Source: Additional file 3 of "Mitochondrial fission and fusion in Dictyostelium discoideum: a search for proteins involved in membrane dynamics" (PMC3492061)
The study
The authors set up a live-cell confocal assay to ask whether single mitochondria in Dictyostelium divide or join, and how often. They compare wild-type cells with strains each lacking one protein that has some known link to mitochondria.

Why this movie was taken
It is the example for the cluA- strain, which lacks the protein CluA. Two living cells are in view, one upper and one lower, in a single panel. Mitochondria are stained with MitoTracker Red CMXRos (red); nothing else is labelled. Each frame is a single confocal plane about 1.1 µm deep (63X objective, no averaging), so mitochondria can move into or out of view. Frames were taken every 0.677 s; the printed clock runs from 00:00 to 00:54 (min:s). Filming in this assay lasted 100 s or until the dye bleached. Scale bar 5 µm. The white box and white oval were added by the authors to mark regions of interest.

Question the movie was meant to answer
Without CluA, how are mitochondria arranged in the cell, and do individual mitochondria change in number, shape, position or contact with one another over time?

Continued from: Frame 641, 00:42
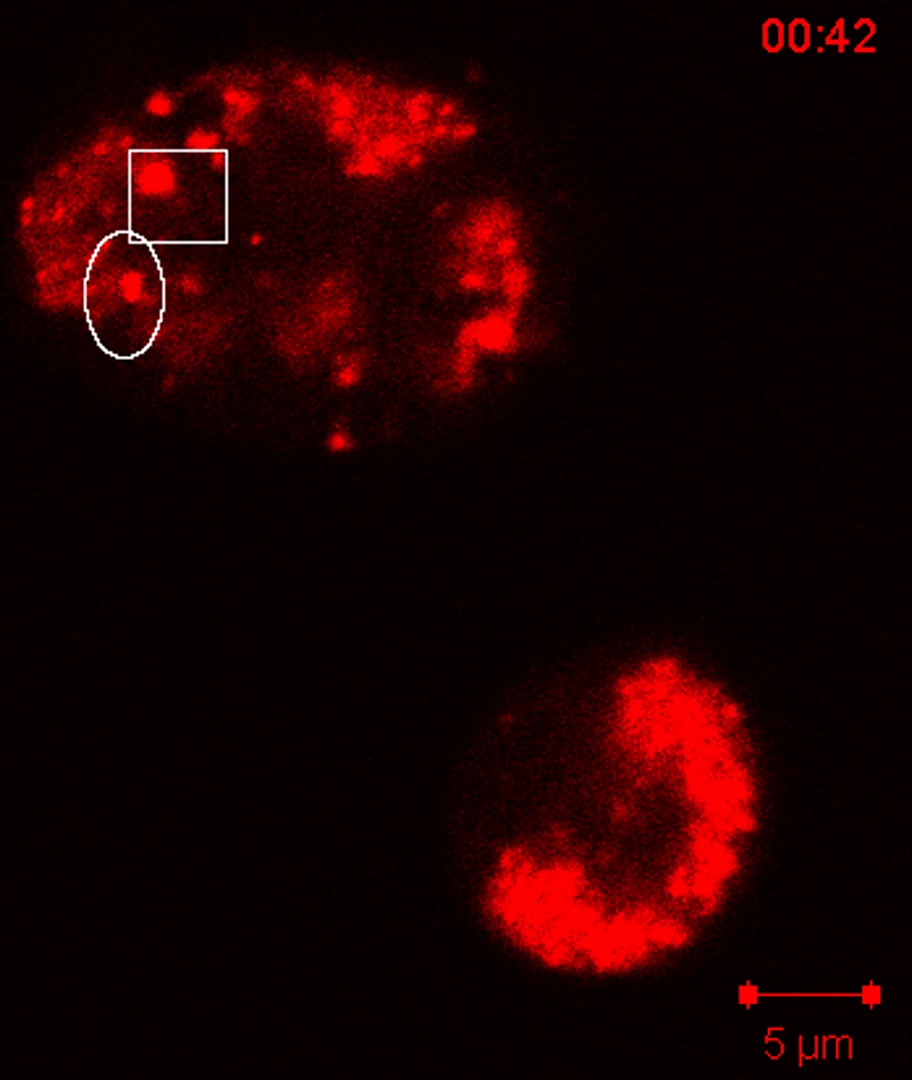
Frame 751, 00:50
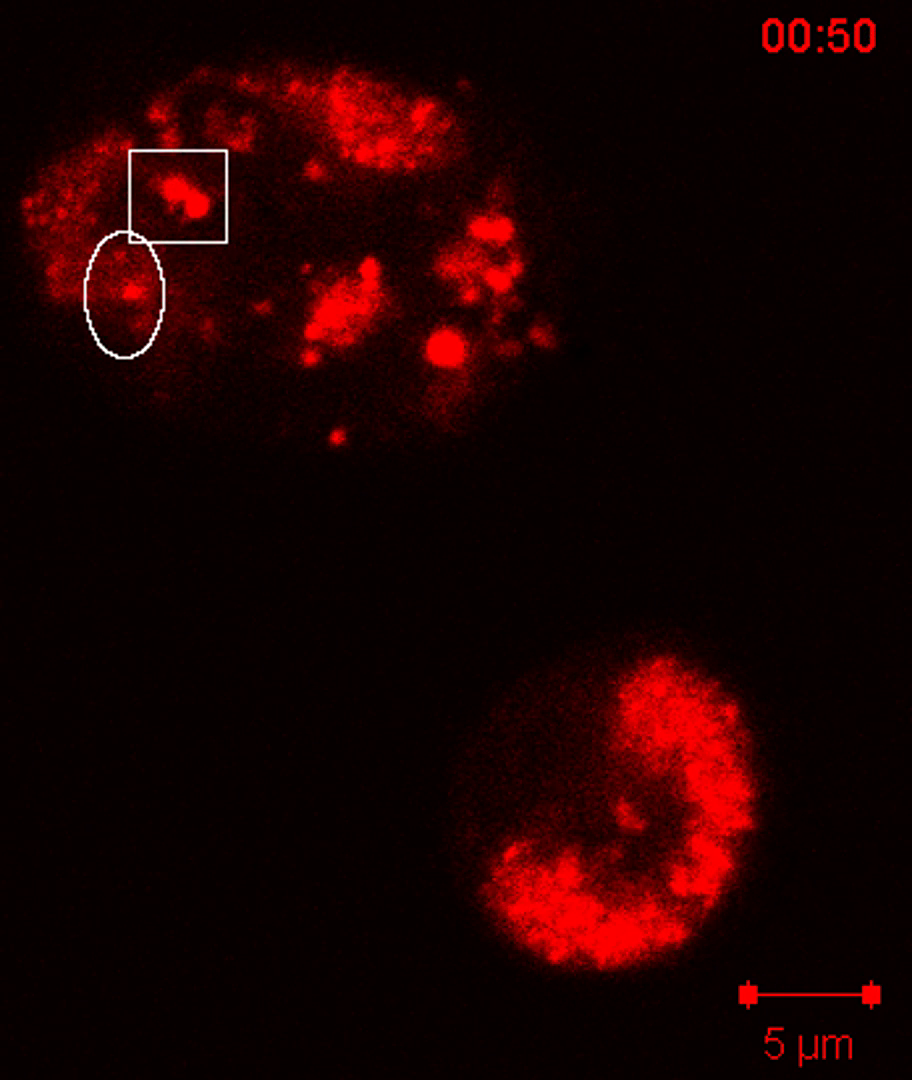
The upper cell's clusters separate again while others move back into the plane, so its mitochondria remain mobile and only loosely grouped. In the oval, the joined body notches at 00:44 and within a second is two again; the dimmer part then fades. The joining lasted about two seconds, so brief contact or overlap explains it better than lasting fusion.

The flank band that had closed by 00:42 parts by 00:46 into a lumpy upper group and a hazy lower one. A round mitochondrion, or tight clump, about 1.6 µm across then appears sharply in that haze between 00:48 and 00:50. It brightens in place with no parent body narrowing beside it, so focal crossing is likelier than division. The central mass likewise sharpens over about six seconds into a compact group, which shows that its earlier dimming was largely loss of focus.

In the box, the body stretches at 00:44, rounds up by 00:48, then becomes two-lobed by 00:50. This could be early fission, but the earlier stretching and rounding suggest a touching pair tumbling in and out of end-on view.

One small mitochondrion at the lower edge barely moves, consistent with local tethering. In the lower cell, the crescent holds and a mitochondrion in its hollow sharpens again, so the earlier fading there was not bleaching alone.

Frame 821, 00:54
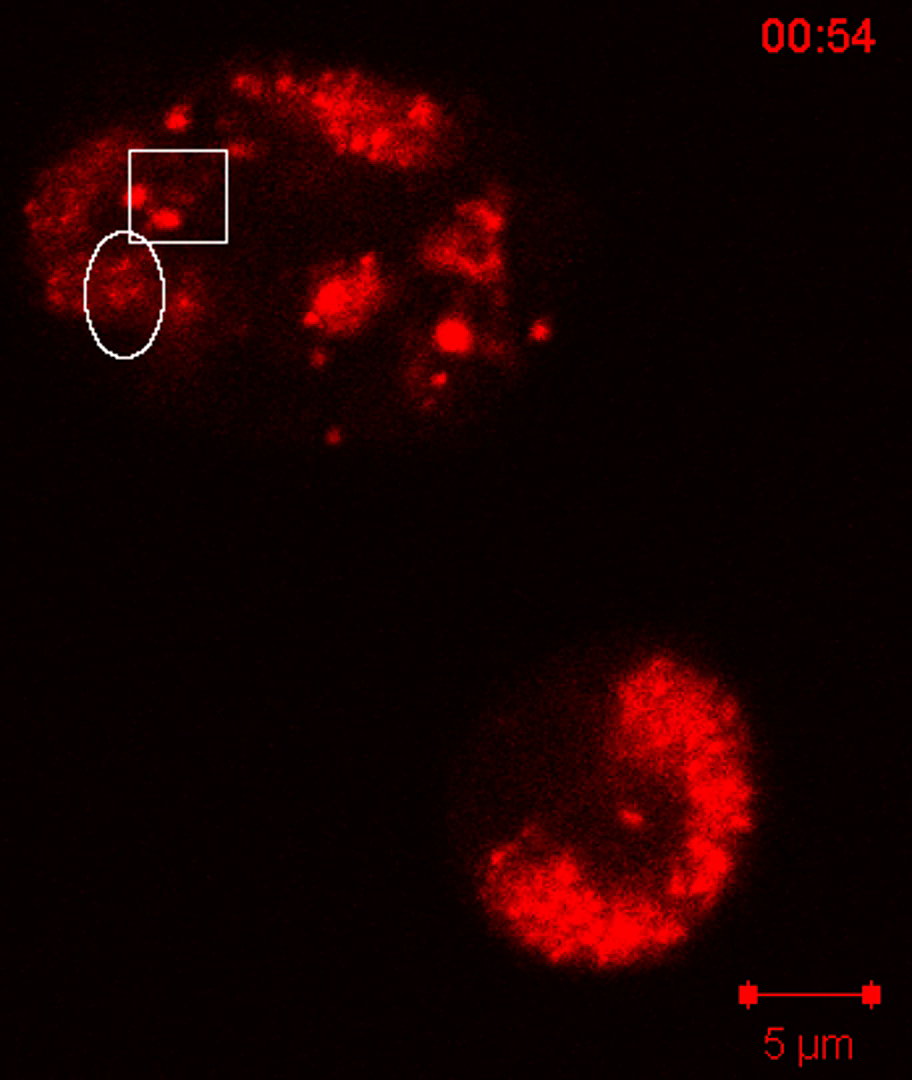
The upper cell now gives its clearest fission candidate. The two-lobed body in the box narrows and by about 00:51 shows two round mitochondria, each nearly 1 µm across. A thin bridge still links them at 00:52 and is largely gone by 00:53, when their centres are about 1.5 µm apart and both have moved toward the nearby flank. A bridge that thins and breaks fits a constricting division neck. However, the body's visible signal rose by about a quarter as it opened out at 00:49–00:50, as expected if overlapping mitochondria turned into the plane. Earlier work also described thin membranous strands joining clustered mitochondria in this mutant (cited in PMC4801864). Fission and release of a linked pair therefore both remain possible.

Elsewhere, weak contacts and focal movement still suffice. The upper part of the flank group opens into a ring, perhaps around a vesicle, while small mitochondria sharpen from the haze below the round one. Those in the oval blur, then partly return.

The lower cell's crescent persists with one mitochondrion in its hollow. Over 54 seconds, CluA loss therefore leaves mitochondria clustered but not immobile. The authors' group reported lower fission and fusion rates without CluA, although its later solvent-treated controls were similar in both strains (PMC4801864). A single movie cannot show either.

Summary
Mitochondria in these CluA-lacking amoebae stay grouped, but groups in the upper cell are loosely held. MitoTracker loads according to membrane potential, so the strong staining at 00:00 suggests the mitochondria were energised when loaded. At that point the upper cell holds broad masses and the lower cell a thick crescent around one side.

From 00:04 the upper masses loosen and exchange neighbours. A free mitochondrion moves about 1.7 µm by 00:10, and another about 2 µm in two seconds after 00:20. These bursts, about 0.6 and 1 µm/s, far exceed the 0.16 µm/s average reported for such cells (PMC4801864), so cytoplasmic flow probably contributes. A pair joined near 00:12 separates by 00:18, a pair in the oval joins at 00:42 and parts at 00:44, and the flank groups close by 00:42, then part by 00:46, so contacts look reversible. In the box, a two-lobed body becomes two by 00:51 and its thin bridge is largely gone by 00:53, the best fission candidate.

The crescent persists throughout while small mitochondria come and go around it. The upper cell loses about two thirds of its mean signal and the lower about a third, so bleaching alone probably does not explain the upper cell's dimming; movement out of the thin plane adds to it. Earlier work shows that CluA limits clustering, but the movie does not show how.

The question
The movie answers this partly. Arrangement is clear: mitochondria are crowded into several shifting masses in the upper cell and one persistent crescent in the lower (00:00 to 00:54), with a few free individuals. A wild-type cell in the same assay also shows dense, touching groups, so the upper cell's arrangement is not clearly mutant; the one-sided crescent is more distinctive. Position, contact and outline clearly change, as at 00:10–00:20 and 00:42–00:54, although rotation and focal movement explain some outline changes.

True changes in number are unproven. The separations at 00:05–00:06 and, in the box, 00:49–00:53 could be fission or release of a touching or linked pair. The joinings at 00:12 and 00:42 look like fusion by outline, but both were undone within seconds, so lasting fusion is not shown. Early saturation, a single plane and the lack of matrix mixing data limit the reading. Two mutant cells cannot show an effect of CluA on rates.

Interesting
The two cells differ: the upper cell's masses break up and regroup while the lower crescent keeps its shape. Both loose and tight clusters are known in this mutant, and disrupting actin or microtubules shifts tight ones toward loose (PMC4801864). The cytoskeleton may therefore be holding the lower crescent together more firmly, but I am sure only of the difference. Live volume imaging of many cells with actin and microtubule markers would test it.

One small mitochondrial spot near the upper cell's lower edge stays within a region about 0.6 µm across from about 00:31 to 00:54 while others regroup. Signal is present at the same site from 00:00, as a broader group that fades to haze before the spot sharpens. It may be tethered to the cortex or a microtubule. I am moderately sure, since one could have replaced another during the haze. Fast volume tracking with a microtubule marker would tell.

By 00:54 the upper flank group forms a ring around an unstained centre. Mitochondria may be packing around a vesicle or vacuole, but confidence is low because chance arrangement could look the same. Endosome, contractile vacuole and lipid droplet markers would identify what lies inside.

